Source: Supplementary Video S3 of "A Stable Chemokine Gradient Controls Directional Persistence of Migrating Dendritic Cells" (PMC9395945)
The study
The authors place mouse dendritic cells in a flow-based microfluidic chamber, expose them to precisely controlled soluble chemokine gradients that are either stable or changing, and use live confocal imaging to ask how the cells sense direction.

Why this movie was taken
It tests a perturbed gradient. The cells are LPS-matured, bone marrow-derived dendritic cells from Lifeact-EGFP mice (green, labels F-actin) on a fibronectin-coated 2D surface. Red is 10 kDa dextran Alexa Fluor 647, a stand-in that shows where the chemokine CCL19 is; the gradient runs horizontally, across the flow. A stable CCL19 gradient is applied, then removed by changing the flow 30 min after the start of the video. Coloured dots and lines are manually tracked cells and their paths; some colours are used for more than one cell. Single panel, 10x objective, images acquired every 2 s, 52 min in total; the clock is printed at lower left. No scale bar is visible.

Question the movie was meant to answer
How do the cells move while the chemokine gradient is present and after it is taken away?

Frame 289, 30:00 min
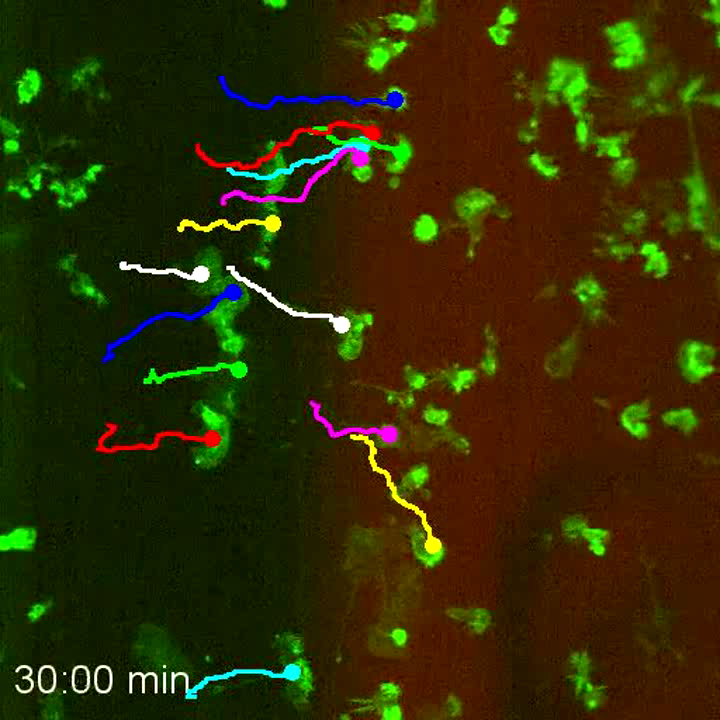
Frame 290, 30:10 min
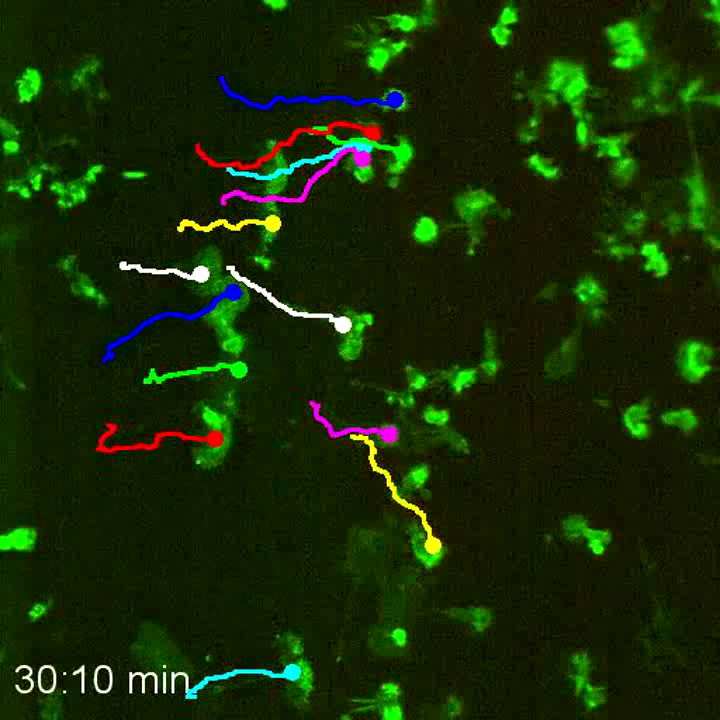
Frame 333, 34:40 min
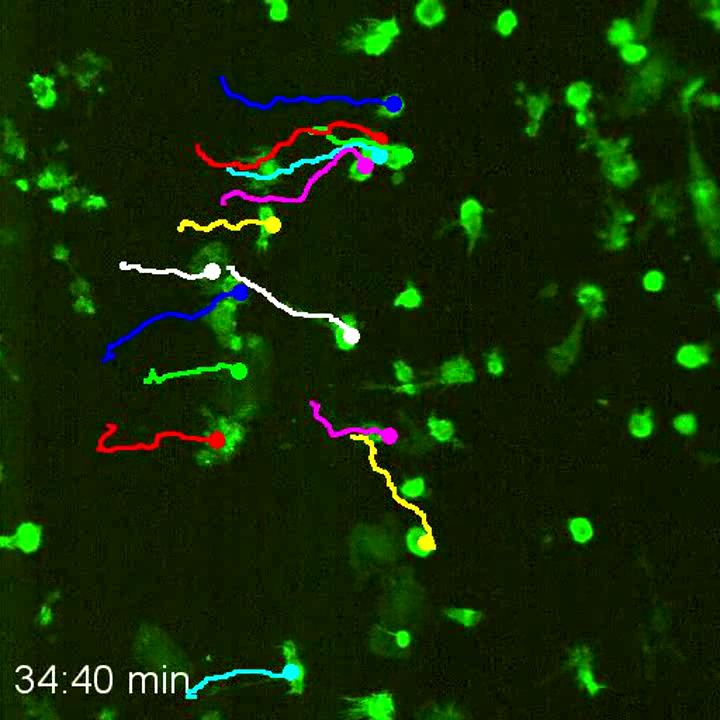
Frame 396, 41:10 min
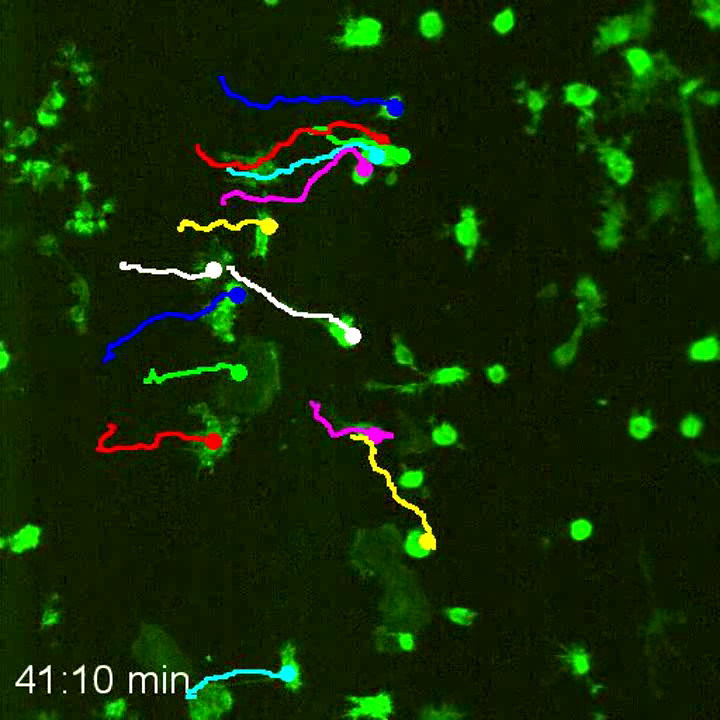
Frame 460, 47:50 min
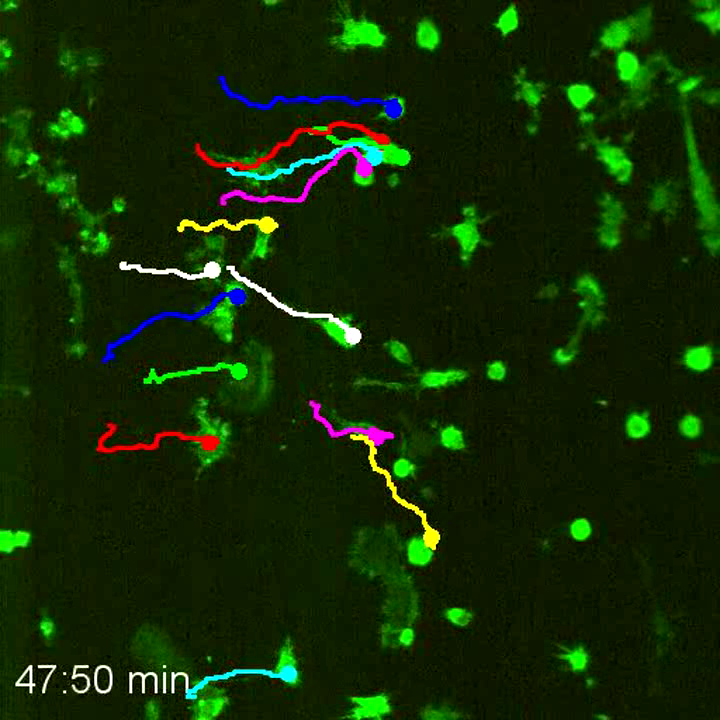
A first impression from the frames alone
A thin lamella keeps spreading toward the former CCL19 side after withdrawal, then forms concentric actin arcs, while its cell stays arrested. Seen: from about 32:40 to 40:00 the far edge of a thin Lifeact region moves a further fraction of a cell width toward the former source, while the neighbouring marker hardly moves. A distinct rim then appears, and by about 43:00-49:00 one or two curved bands lie concentric with the edge before becoming diffuse. Neighbours lose their crescents over the same period. Known: spreading cells can form transverse actin arcs when protrusion is not coupled to rear retraction. Inference: CCL19 loss may stop body translocation before lamellar growth, or remove an inhibition of isotropic spreading. The region could also belong to a separate flat cell that the tracked cell crept onto.

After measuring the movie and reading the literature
One flat cell's front outlasts the chemokine
After the attractant was washed away, seven of eight readable neighbouring cells reached their farthest point within about a minute and a half, but one very flat, dim cell kept pushing its front edge the same way for eight to nine minutes while its back stopped, and then formed a bright actin band and drew back.

The movie was made to show that dendritic cells stop when a CCL19 gradient is removed; the paper reports a mean stop within about 50 s and lamellipodia that retract in seconds. One of nine cells with a readable front does something else. It did not repeat in Video 5, the only other movie opened that tests removal (one cell, whose protrusions retract).

The cell is thin, dim and wide, at the foot of the gradient. The first reader took it for the marked cell's lamella, while allowing that it might be a separate flat cell. It appears separate: from frame 20 to about 190 it lies ahead of the bright marked cell with a dark gap between, and the marker reaches it only later. Whether the bright cell then sits on it, or the hand track moved onto it, cannot be told.

The edge advance is real. Dextran disappears at frame 290. The front was moving at about 3-4 px/min before this and goes on at about 3-5 px/min until minute 38-39, gaining 30-40 px, then reverses at about -1 px/min. Its rear stops within 1-3 min. Drift, background and repeated frames do not explain this; video coding blurs single time points, and the lowest-threshold fits failed.

So the front failed to stop; it did not start to spread at 32:40. That weakens release of isotropic spreading, but does not exclude it: the clean fits rise modestly after removal, and growth across the gradient was not measured. Continued lamellar growth after the body stops is supported if the flat cell's own rear is used.

When protrusion ends, a bright band sits 8-10 px behind the edge and moves inward; an inner band is weak. This resembles lamellipodial actin gathering into an arc, but myosin was not imaged, and rims of other flat cells also sharpened late.

Seven of eight readable bright neighbours reached their farthest front by 31.3 min, the eighth at 32.8, the flat cell at 39.0. Small local signal is not enough to explain it, since two other foot cells stopped promptly. Of the three other flat cells, one moved 5-6 px, one was static and one unreadable. A more adherent cell type is possible but untested, and removal also halves total flow.

Polarity outliving a gradient is known in MCF7 cells (PMC9282860). What is left is one cell with front and rear uncoupled: a new instance of a known kind, worth a nuclear label, myosin imaging and a constant-flow washout.

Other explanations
Not mutually exclusive.
1. CCL19 loss releases spreading (first reader). For: width along x grows from about 32 to 63 px, and all three clean fits rise somewhat just after removal. Against: the advance began before removal and the rear does not extend backward. Growth across the gradient (y) and total area were not measured, so isotropy is untested. 15%.
2. The tracked cell's own lamella. Against: two objects with a dark gap for about 170 frames. Open: after frame 190 the ring around the marker falls to about the level of the coding halo, so the hand track may have hopped onto the flat cell or the bright cell may be under the disc. 10%.
3. Focus or display. Against: no drift, steady background, edge enters dark pixels and later leaves them. For: rims also sharpen in other flat cells after about min 40. 10% for the edge, 25% for the rim's contrast.
4. Changed flow: inlets go from 70/10/70 to 0/0/70 ul/min, halving total flow. Against: motion began before. For: it is a real simultaneous change, with no constant-flow control. 15%.
5. Crowding by bright neighbours above and below shaped the front. Not testable.
6. The cell moves by its own polarity and ignores CCL19. For: no consistent speed change. Against: its rear stopped soon after removal. Flat cells in Video 4 extend edges around the time CCL19 floods in, but flow changes too and one edge moved before dextran arrived, so this does not show CCL19 sensing. 25%.

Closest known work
Nearest opened: PMC9282860 (passages). MCF7 cells after EGF gradient wash-out keep polarised receptor signalling about 40 min on average (range 4-159 min), with memory in shape and migration direction. Same: polarity outlives the cue. Different: epithelial cells, EGF, continued migration. Left as new: one marrow-culture cell whose front goes on while its rear stops after CCL19 removal.
PMC9395945 (opened; the source): reports arrest and rapid lamellipodial retraction, not this exception.
PMC4272253 (search abstract only): Dictyostelium directional sensing is suppressed when attractant falls; no lamella.
PMC3718327 (abstract only): actin stress-fibre types in migrating cells; background for arcs.
PMC8553091 (abstract only): model in which a lamellipodial network under retrograde flow produces arcs.
PMC3790761, PMC6830806 (abstracts only): GM-CSF marrow cultures can give immature macrophages or are heterogeneous; makes another cell type plausible, not shown.

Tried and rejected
Marker-ring brightness to tell whether the bright tracked cell is still under the disc: ambiguous. Local dose as sole cause: rejected as sufficient, since yellow1 and blue2 stopped quickly at equal drops, though red2 was late. Second flat cell as a repeat: too small; flat2's 600-620 row band was saturated by a neighbour; flat4 static. Threshold 8 and some 12 fits failed. Video 4 flat cells as control: chemokine and flow both change. First memory run failed for lack of memory. Growth across the gradient and total area: not measured.

